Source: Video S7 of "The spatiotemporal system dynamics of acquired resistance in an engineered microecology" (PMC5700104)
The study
The authors engineered two non-motile E. coli strains. The killer constantly makes the diffusible signal AHL; the prey carries a circuit designed to make lysis protein E when AHL binds LuxR, whose expression is raised by arabinose and IPTG. They film how the two grow together on rich LB agar.

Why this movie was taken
Prey colonies picked from earlier killer-prey plates were streaked with and without AHL, and some were sequenced; selected isolates were then plated against the killer again. This movie belongs to that set (Videos S6-S8). Which isolate it shows, and whether arabinose and IPTG are present, is unsure. Prey is spread over the whole dish (probably 8.5 cm) and killer is dotted at the centre. A flatbed photo scanner at 37 °C took one frame per hour; the printed clock runs 0 to 100 hr. Fluorescence is not imaged. Red is probably a computed overlay of the recent rate of brightness change (described for other videos), added to the raw scan; it may also mark noise outside the dish.

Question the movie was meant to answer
How does this prey isolate grow across the plate, near and far from the killer, over time?

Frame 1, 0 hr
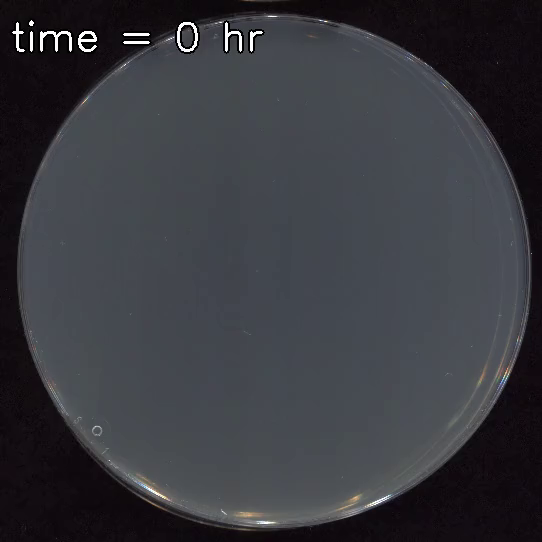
Two non-motile E. coli strains share this agar plate: prey spread across the whole surface and killer spotted at the centre. The killer constantly makes AHL, a small molecule that crosses membranes and diffuses through agar, so its concentration should be highest near the spot and fall with distance. In prey with an intact circuit, AHL binds LuxR and the complex switches on lysis protein E. From other work, E blocks MraY, an enzyme that makes cell-wall precursors, so growing cells fail to build wall at division and burst. Arabinose and IPTG would raise LuxR and so sensitivity, but whether they are present is unsure. This prey descends from a colony picked off an earlier killer-prey plate, so it may still be sensitive or may carry a mutation that breaks the circuit. A zone of poor growth around the killer would point to sensitivity; an even lawn right up to it would point to resistance, or to an uninduced circuit.

At 0 hr neither strain has grown enough to scatter light detectably: the agar is uniformly dark, with no lawn and no distinct killer colony at the centre. The cells are presumably sparse and in lag or their first divisions, with little AHL yet accumulated, so the prey's phenotype cannot be judged.

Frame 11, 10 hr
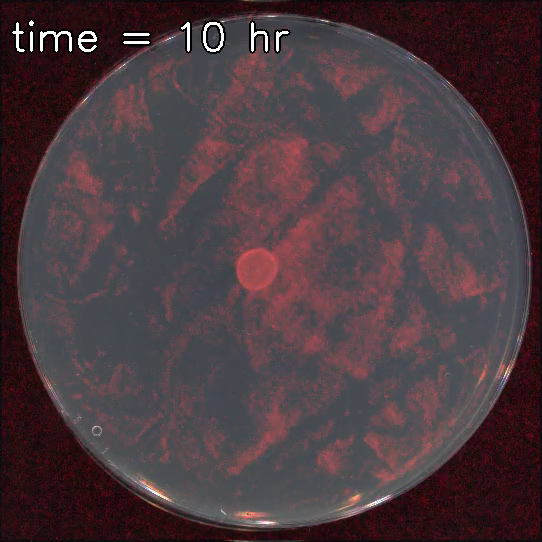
Both strains have left lag and are growing fast, the killer first. Its spot brightens faintly at 5 hr and is distinct by 7 hr, whereas most prey brightening appears after 8 hr. The killer probably leads because it was dotted at higher density and needed fewer doublings to scatter detectable light. Its outline barely widens from 7 to 10 hr, so these non-motile cells are mainly thickening within the original drop, with a slightly stronger rim where fresh nutrients may be reaching the edge.

The prey brightens in angular, streaky patches, probably reflecting uneven spreading. The gaps form no ring around the killer, and prey is growing right up to its edge on one side. AHL could plausibly have diffused about a centimetre by now, so this leans toward a weakly responding or resistant isolate. However, low AHL, uninduced LuxR or delayed lysis could look the same this early.

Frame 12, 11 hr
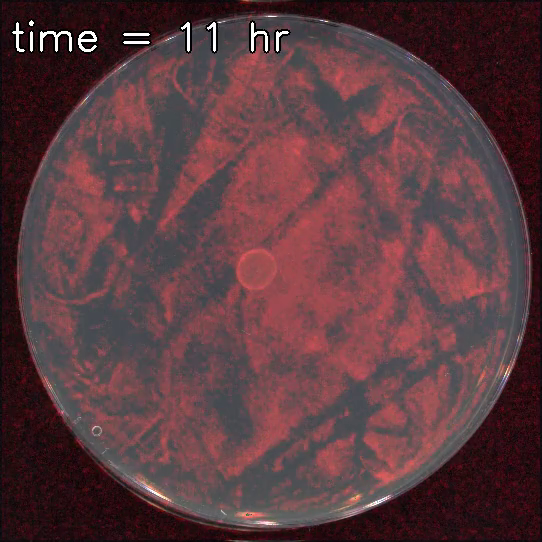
Both strains are now growing fast. In one hour the prey's scattered patches strengthen and merge into a near-continuous lawn. In rich medium at 37 °C, E. coli can double two or three times in an hour, so thinly seeded areas can quickly catch up. The remaining gaps are mostly straight or angular, which supports uneven spreading.

The killer spot keeps thickening at least as fast as the prey beside it. Its rim gains more than its interior, so the strong edge reflects extra growth where cells can draw on fresh agar rather than a halt in the centre. The crowded interior may already get less oxygen or nutrient per cell, but nothing here shows it slowing. AHL production should rise with this biomass.

Prey touching the killer on one side thickens about as strongly as distant prey. Protein E kills growing cells, so this strengthens the case for a resistant or uninduced isolate, although delayed lysis remains possible. The dark patches on the other side resemble gaps elsewhere, not a killing halo.

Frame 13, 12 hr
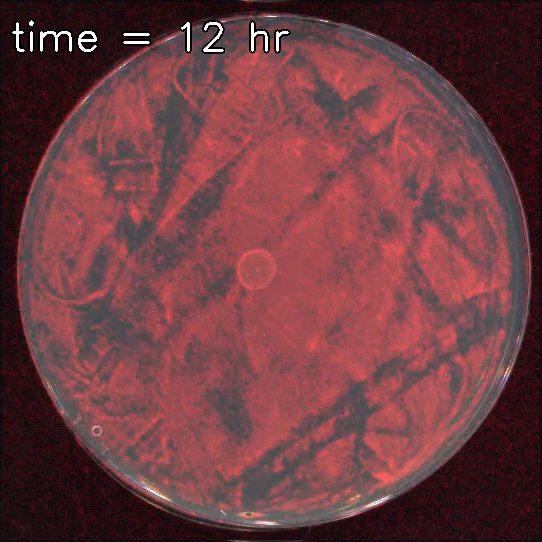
The prey's thinly seeded areas are now catching up, so growth is visible over nearly the whole plate. Dark gaps become mottled across their interiors while their long straight borders stay in place, as expected if scattered non-motile cells are dividing where they landed, rather than neighbours moving in. Much of the gap pattern is therefore delayed growth from sparse seeding, and the lawn as a whole makes its largest hourly gain in this step.

The sparse side next to the killer is filling in as well, which weakens a killing halo as the explanation for its earlier darkness. AHL should be highest there, yet the darkest remaining gaps mostly lie well away from the killer. This fits a resistant or uninduced isolate, although lysis could still come later or be outpaced by division. The killer keeps its outline and stronger rim, with no visible spread into the prey.

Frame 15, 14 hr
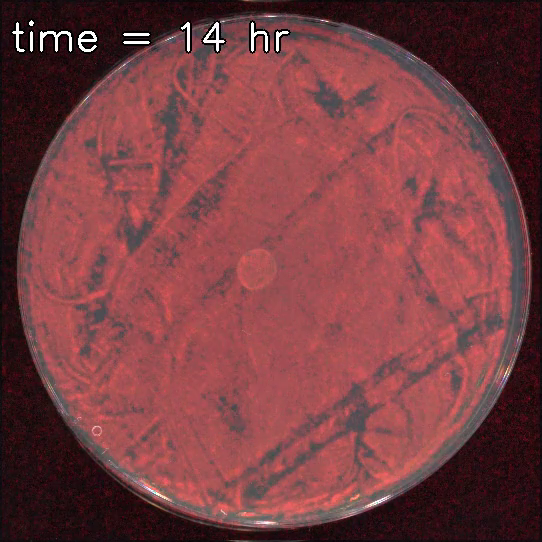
The prey is closing its lawn over most of the plate, including the ground next to the killer where AHL should be highest. The sparse patch touching the killer shrinks to a thin, speckled remnant, while the largest surviving gaps lie well away from it. Gaps break into smaller islands rather than simply being overrun from their borders, as expected if separate microcolonies enlarge and merge. Most of this filling happens by 13 hr. The gaps that persist probably received very few cells, and non-motile neighbours can enter them only by slow colony expansion.

The killer keeps its width and goes on thickening, somewhat faster than the prey beside it. Its rim loses its lead over the interior, probably because closing prey now competes for the fresh nutrients that fed the edge.

With no killing halo, a resistant or uninduced isolate remains the best reading. Partial lysis hidden by division, or lysis that comes later, is not excluded.

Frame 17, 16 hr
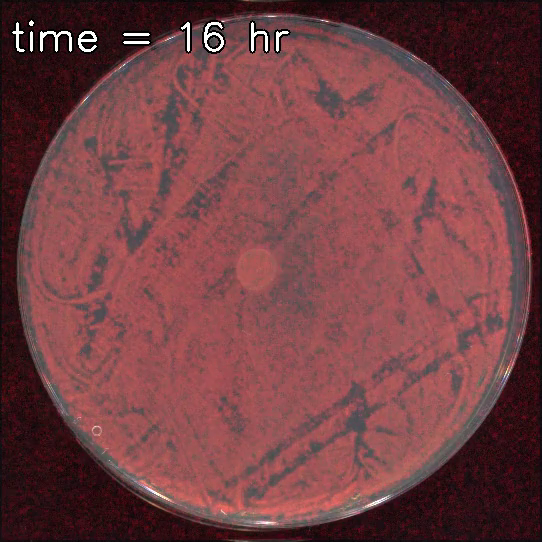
The prey is leaving its fast-growth phase across most of the lawn, probably as crowded cells deplete nutrients or oxygen. At 15 hr the overlay is still strong and more even; by 16 hr it drops and breaks into fine speckles even where the lawn had closed. The lawn itself still brightens a little, so these speckles mark slowed growth, not lost cells. Some seams dark again at 16 hr may likewise hold slow-growing cells, so overlay gaps alone, which I leaned on earlier, do not prove bare agar.

Slowing is most marked in a broad patch touching one side of the killer. AHL-driven lysis offsetting growth could begin this way, but the patch is lopsided and elongated rather than a ring. Prey within a few millimetres of the killer has also thickened at least as much since 0 hr as prey near the plate's edge. Uneven depletion would fit better. Resistance or non-induction remains favoured.

The killer's edge has stayed in place to within about 0.1 mm since 8 hr, so it thickens without measurable spread.

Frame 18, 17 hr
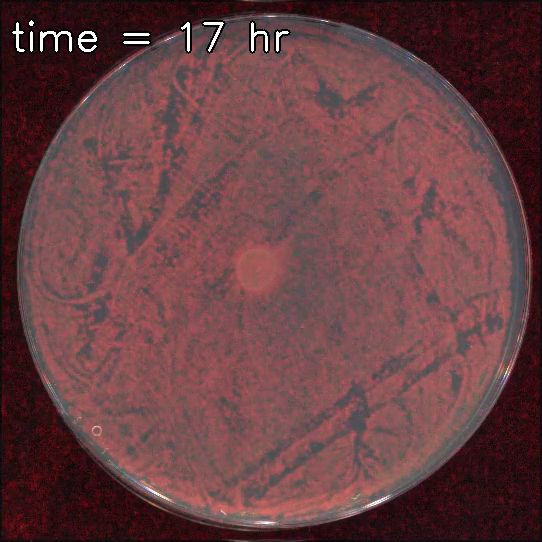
Most of the prey lawn is slowing further, probably as nutrients or oxygen run short. The overlay's dimming and finer speckling across the plate fit cells nearing stationary phase. The long-standing gaps barely change.

The prey bordering the killer now behaves differently: a diffuse collar of stronger change surrounds the spot, about 1-2 mm wide and wider on one side. The lawn in this collar is still brightening, several times faster than distant prey. Non-motile E. coli colonies expand by only tens of micrometres an hour (about 45 in PMC6411370), so the collar is too wide for killer growth and reflects cells already there.

This is the first change centred on the killer. Brightening argues against net lysis. Prey there may be growing on, or starting to grow again, on something the killer releases or changes in the agar; AHL acting on the prey's physiology, or moisture spreading from the spot, could also contribute. No cleared ring appears, so a resistant or uninduced circuit stays the better reading.

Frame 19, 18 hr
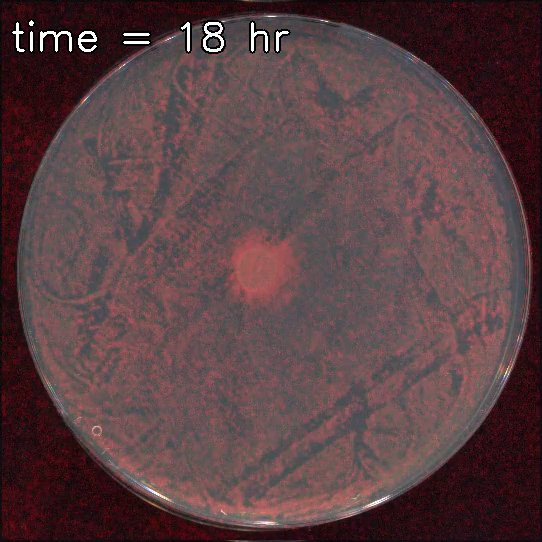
The prey next to the killer is brightening over a wider area, while most of the lawn slows further towards stationary phase. The collar now reaches roughly 2-4 mm beyond the killer's rim, about 1 mm farther than at 17 hr. Prey there gains light scatter about twice as fast as the distant lawn, and the killer's own outline stays put. So a response is spreading through resident prey, not killer cells invading.

A millimetre an hour suits a diffusing molecule reaching its effective threshold. AHL is the obvious candidate, though moisture or nutrients could do the same. The collar's edge is ragged and cuts in at the sparse seam beside the killer, as expected if the signal depends on prey being there; this weakens the moisture explanation.

The gain looks like continued or renewed growth rather than killing, although changed cell size or lysis debris can also scatter more light. The prey is plainly not indifferent to the killer, but this response is the opposite of the thinning that strong protein E lysis should cause.

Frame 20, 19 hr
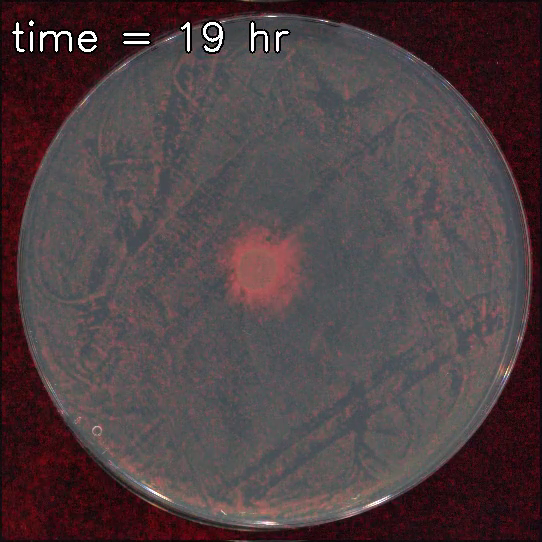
The prey has split into two states: most of the lawn is almost at a standstill, while cells around the killer keep brightening. The overlay's fading to sparse speckles within an hour fits prey entering stationary phase. Weak activity lingers in outer, patchily seeded areas, where cells probably still have unused nutrients.

The collar extends roughly another millimetre, to about 3-6 mm beyond the killer's rim, while the killer spot itself stays in place and weakens. The response is therefore still travelling through resident prey and does not simply follow the lawn's general slowdown. AHL remains a plausible driver, and the notch at the sparse seam persists.

From other work, stationary cells do not lyse even when protein E accumulates in them, but lyse at once when given a growth impulse (PMC5029484). Prey farther out may therefore be protected even as AHL arrives. Prey in the collar gains scatter instead of losing it, so locally prolonged or renewed growth is the simplest reading; net killing is not supported.

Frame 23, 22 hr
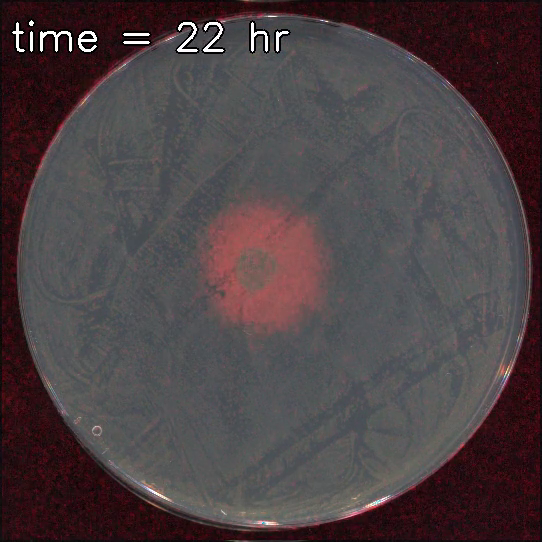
The response around the killer is spreading into prey that had nearly stopped changing. Its front moves outward fairly steadily at roughly a millimetre an hour, reaching about 6-9 mm beyond the killer's rim, while the distant lawn loses almost all overlay signal, consistent with stationary phase. Ground that was quiet at 19 hr is now active, so prolonged local growth alone no longer explains the advance: quiet cells are being switched into a new state.

Prey beside the killer stays active behind the front, so each cell's neighbourhood changes for hours. The killer spot slows to its weakest signal so far, but does not fall silent, and it keeps its outline, which again rules out its invasion. Slowed killers could still make AHL, and AHL already in the agar keeps diffusing. The patch is now nearly round, and the notch has shrunk to a thin seam, as expected for a diffusing cue.

The switched-on lawn brightens by about one unit of scan brightness an hour while distant prey hardly changes. Renewed growth fits this best; if lysis occurs, it is outweighed.

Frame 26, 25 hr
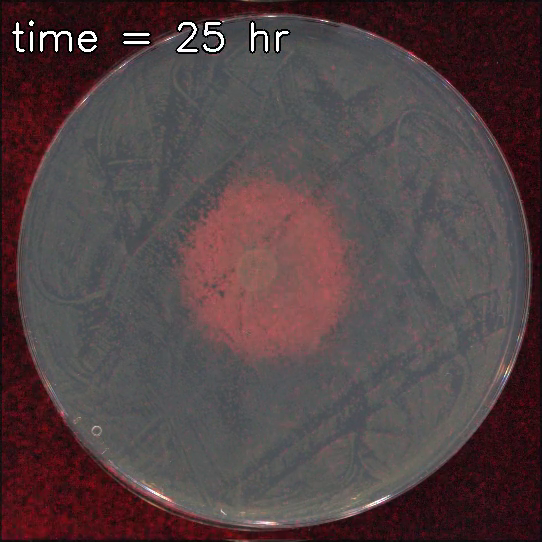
Prey in an ever wider area is leaving its near-standstill, with the response now reaching about 10-12 mm beyond the killer's rim, 3-4 mm farther than at 22 hr. The front keeps advancing at just over a millimetre an hour while the distant lawn stays quiet. That distance suits AHL diffusion, but a threshold fed by diffusion alone often slows with distance. Continued AHL supply could offset this, or products of responding cells could help carry it outward. Where the front meets sparse seeding, it breaks into small islands, again placing the response in prey cells.

Behind the front, the response is duller in prey beside the killer, suggesting that the oldest responders are slowing. The killer spot, weakest at 21-22 hr, picks up again and by 25 hr changes about as strongly as the prey around it, brightening without widening. Cells there, killers or prey trapped under the drop, may be resuming growth too.

The responding lawn has gained clearly in brightness. Cells that resume growth should become open to protein E, so a gain here, where AHL should be highest, favours a broken, weak or uninduced circuit.

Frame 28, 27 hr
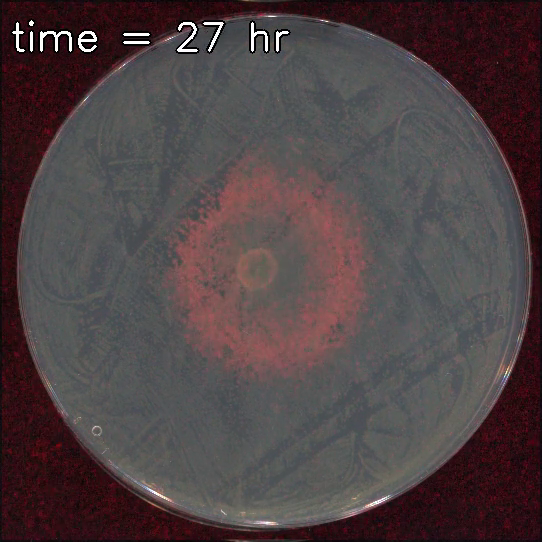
The prey's response has become a travelling pulse: cells nearest the killer are finishing while cells farther out start. The front now reaches about 11-15 mm beyond the killer's rim, still gaining over a millimetre an hour. Behind it, a patch quiet only in places at 26 hr opens into an off-centre zone by 27 hr, leaving a ragged ring. Prey that responded at 18-19 hr has gone quiet, so each neighbourhood seems to change for roughly eight hours. AHL should remain high beside the killer, so the response probably ends because its substrate runs out.

With the overlay gone, the inner lawn is clearly brighter than before the pulse, by well over half of its whole first-growth gain, while sparse, nearly bare ground in the same zone changes little. The change is therefore in the prey, and a second round of growth is the simplest cause. The lawn also turns warmer in tone, so altered cells or pigment may add to it. Complete killing, or lysis exceeding growth, does not fit. The killer's rim now shows more change than its interior, with no widening, perhaps because its edge cells still reach nutrients.

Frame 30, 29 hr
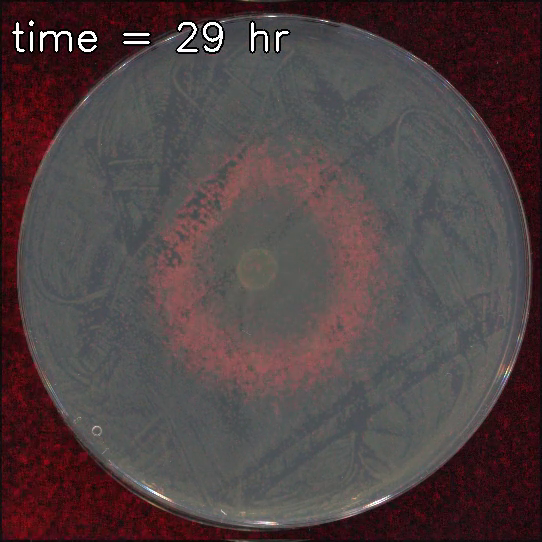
The prey's response is still moving outward as a pulse, and recovery behind it now forms a continuous quiet zone around the killer. The front gains about 2-3 mm in two hours, reaching roughly 15-18 mm beyond the killer's rim. The trailing edge moves at least as fast, so the active band is about 9-11 mm wide. Each neighbourhood therefore responds for some seven to nine hours, then stops, even where AHL should remain high. This fits prey exhausting something local, such as a second nutrient.

In the sparse strip beside the killer, separate prey islands are responding across the bare gaps. The cue therefore probably travels through the agar rather than by cell contact.

The inner lawn is smoother, warmer in tone and brighter than distant prey that has not yet responded, when each is compared with its own starting agar. It keeps that gain after the response stops, as expected of added biomass or a lasting change in the cells, not of a passing flicker. The killer's active rim fades without widening, suggesting its late activity was brief.

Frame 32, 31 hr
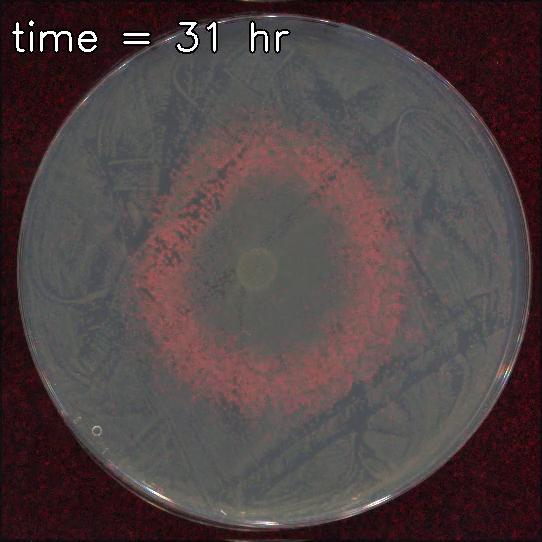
Prey farther out keeps entering the response while cells nearer the killer finish. The front gains roughly 3-4 mm in two hours, reaching about 17-22 mm beyond the killer's rim, and the trailing edge follows more slowly over this step. The active band stays about 10 mm wide or slightly more, so the pulse is holding its shape as it travels.

Prey beyond the sparse strip beside the killer now responds too, so the cue has crossed mostly bare agar, which strengthens the case for a diffusible signal. Simple spread of AHL would usually slow with distance, but this front does not. Ongoing AHL supply, or nutrients and other products released by responding prey, may sustain it.

The quiet inner lawn remains continuous, brighter and smoother than before it responded, with no clearing. A second round of growth that thickened the lawn and filled small gaps would explain all three. The killer's faint late activity has ended without spread, so its cells are not the advancing front.

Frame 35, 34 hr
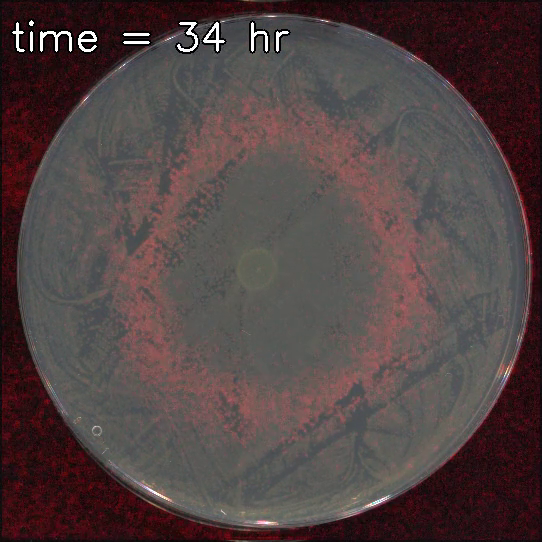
The prey's response keeps travelling outward, with each neighbourhood still switching on and then falling quiet. The front gains about 4 mm in three hours, reaching roughly 20-27 mm beyond the killer's rim, and the trailing edge gains about as much. The active band therefore keeps its width, but it turns patchier and weaker than at 31 hr. Cells are recruited at the same pace and respond for about as long, but change less per hour, perhaps because longer-starved prey has less left to use. Scattered prey beyond the front may also be starting, though scan noise rises in this hour too.

In the sparse strip, gaps left behind the trailing edge look smaller and more speckled, because islands of prey have brightened and rounded. That points to renewed growth within the pulse, perhaps on a second nutrient or on material from dead neighbours, though AHL could have other effects on growth. Clearing remains absent and the killer spot keeps its outline, so lysis has no direct support.

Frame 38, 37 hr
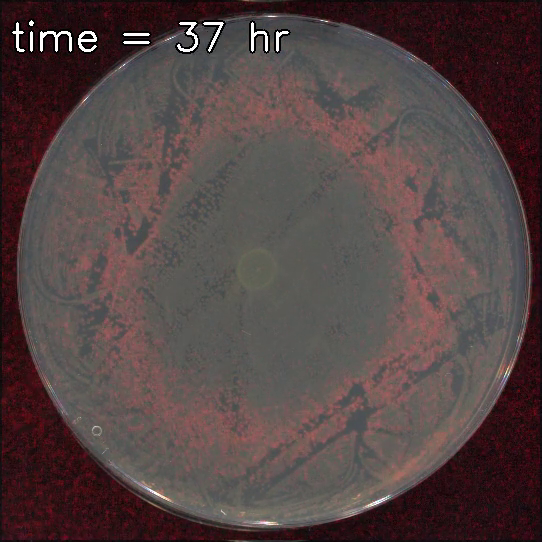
Prey is now being recruited ahead of the compact front, so the response is becoming broader and more fragmented. The trailing edge gains about 4 mm, but the outermost activity jumps farther in places, to about 25-33 mm beyond the killer's rim. Scattered patches near sparse ground strengthen and join the band even when noise outside the dish is low, so they are real responding prey.

AHL's gradient should be shallow this far out, and the dish wall blocks its escape, so wide areas could cross a threshold almost together. Sparse neighbourhoods may respond early because they retain more nutrients. Weak activity near the wall, separate from the front, could instead be independent late growth or scanner drift.

Inside the ring, islands in the sparse strip are now quiet and rounded, with speckled gaps between them, consistent with regrowth that has stopped. The killer has not spread, and no killing zone has cleared.

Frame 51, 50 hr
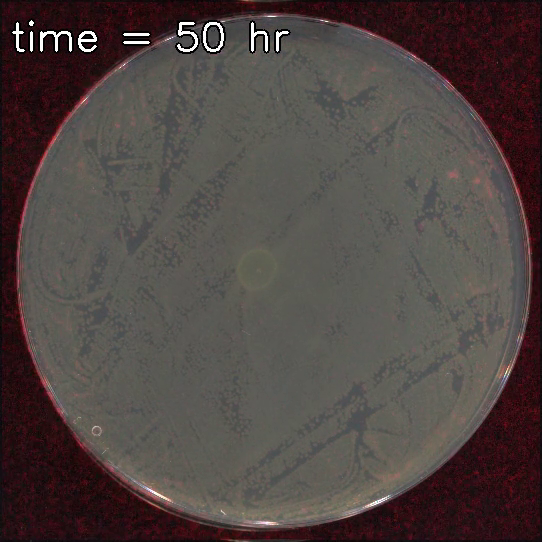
The prey's response has now swept the whole plate and run out. At 37-39 hr the last 10 mm of lawn switches on almost together, much faster than the front had been moving. A cue evened out by the dish wall, or outer prey already close to responding by itself, could do this. The quiet zone then expands to the wall, reaching it on most sides by about 47-48 hr; a last arc persists on one side through 48 hr, then breaks into a few spots by 50 hr. That side lies farthest from the killer, which sits a few millimetres off the dish centre, so its late finish fits a cue from the killer.

The pulse leaves a lasting state: outer prey is brighter by about half of its first-growth gain, as smooth and warm-toned as the inner lawn, and rounded islands speckle many outer gaps. Bare ground changes far less. This is strong evidence for a net gain, probably second growth, over net loss. AHL, or another killer-started metabolic shift, could be the trigger. No zone has cleared and the killer keeps its outline, so the prey population has survived even beside it.

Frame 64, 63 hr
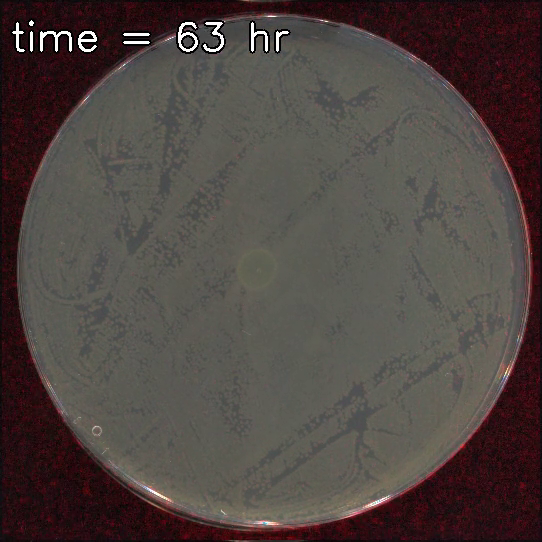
The prey has settled into a plate-wide standstill: the last responding spots, on the side farthest from the killer, fade by about 56-59 hr, and no second pulse starts. Only isolated specks flicker afterwards. Most cells are probably in deep stationary phase, with usable nutrients spent both by first growth and by whatever the pulse released. Any slow balance of death and regrowth would be invisible here.

The gaps and the rounded islands within them keep their shapes for 13 hours, so the regrowth I inferred behind the pulse was brief, and these non-motile cells are not creeping into bare agar. Prey beside the killer also persists without delayed clearing, and the killer keeps its outline. AHL may well remain high, but protein E mainly kills growing cells, so stationary prey could survive even with a working circuit. The late coexistence therefore cannot by itself show resistance.

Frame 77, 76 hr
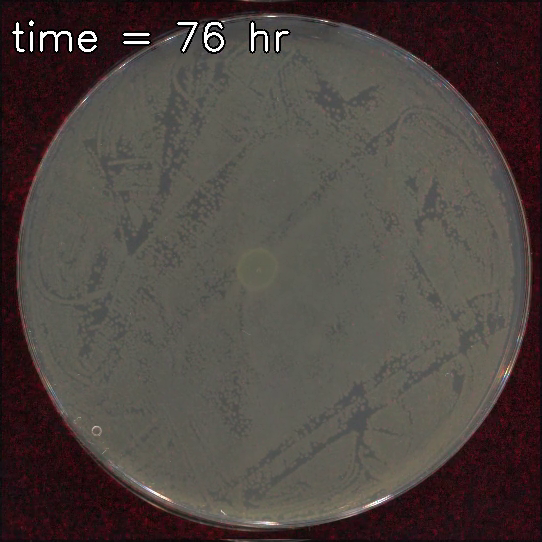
The prey stays in its plate-wide standstill for another 13 hours: no response restarts near the killer or at the wall, and the gaps and rounded islands keep their shapes. Non-motile cells out of usable nutrients can neither swim into bare agar nor divide into it, so the pattern set by seeding and the earlier pulse is now effectively frozen. Flickering signal along the dish wall comes and goes without entering the lawn, so it is not a new wave.

The lawn turns slightly warmer in tone, mostly away from the killer, and the killer's rim stands out a little more. Drying agar or ageing cells could do this without growth. The killer is at most a few tenths of a millimetre wider, barely resolvable, so it is not displacing prey.

AHL has probably had time to spread across the dish, yet no delayed clearing follows. Stationary prey resists protein E anyway, so this persistence still cannot separate a broken circuit from a working one in non-growing cells.

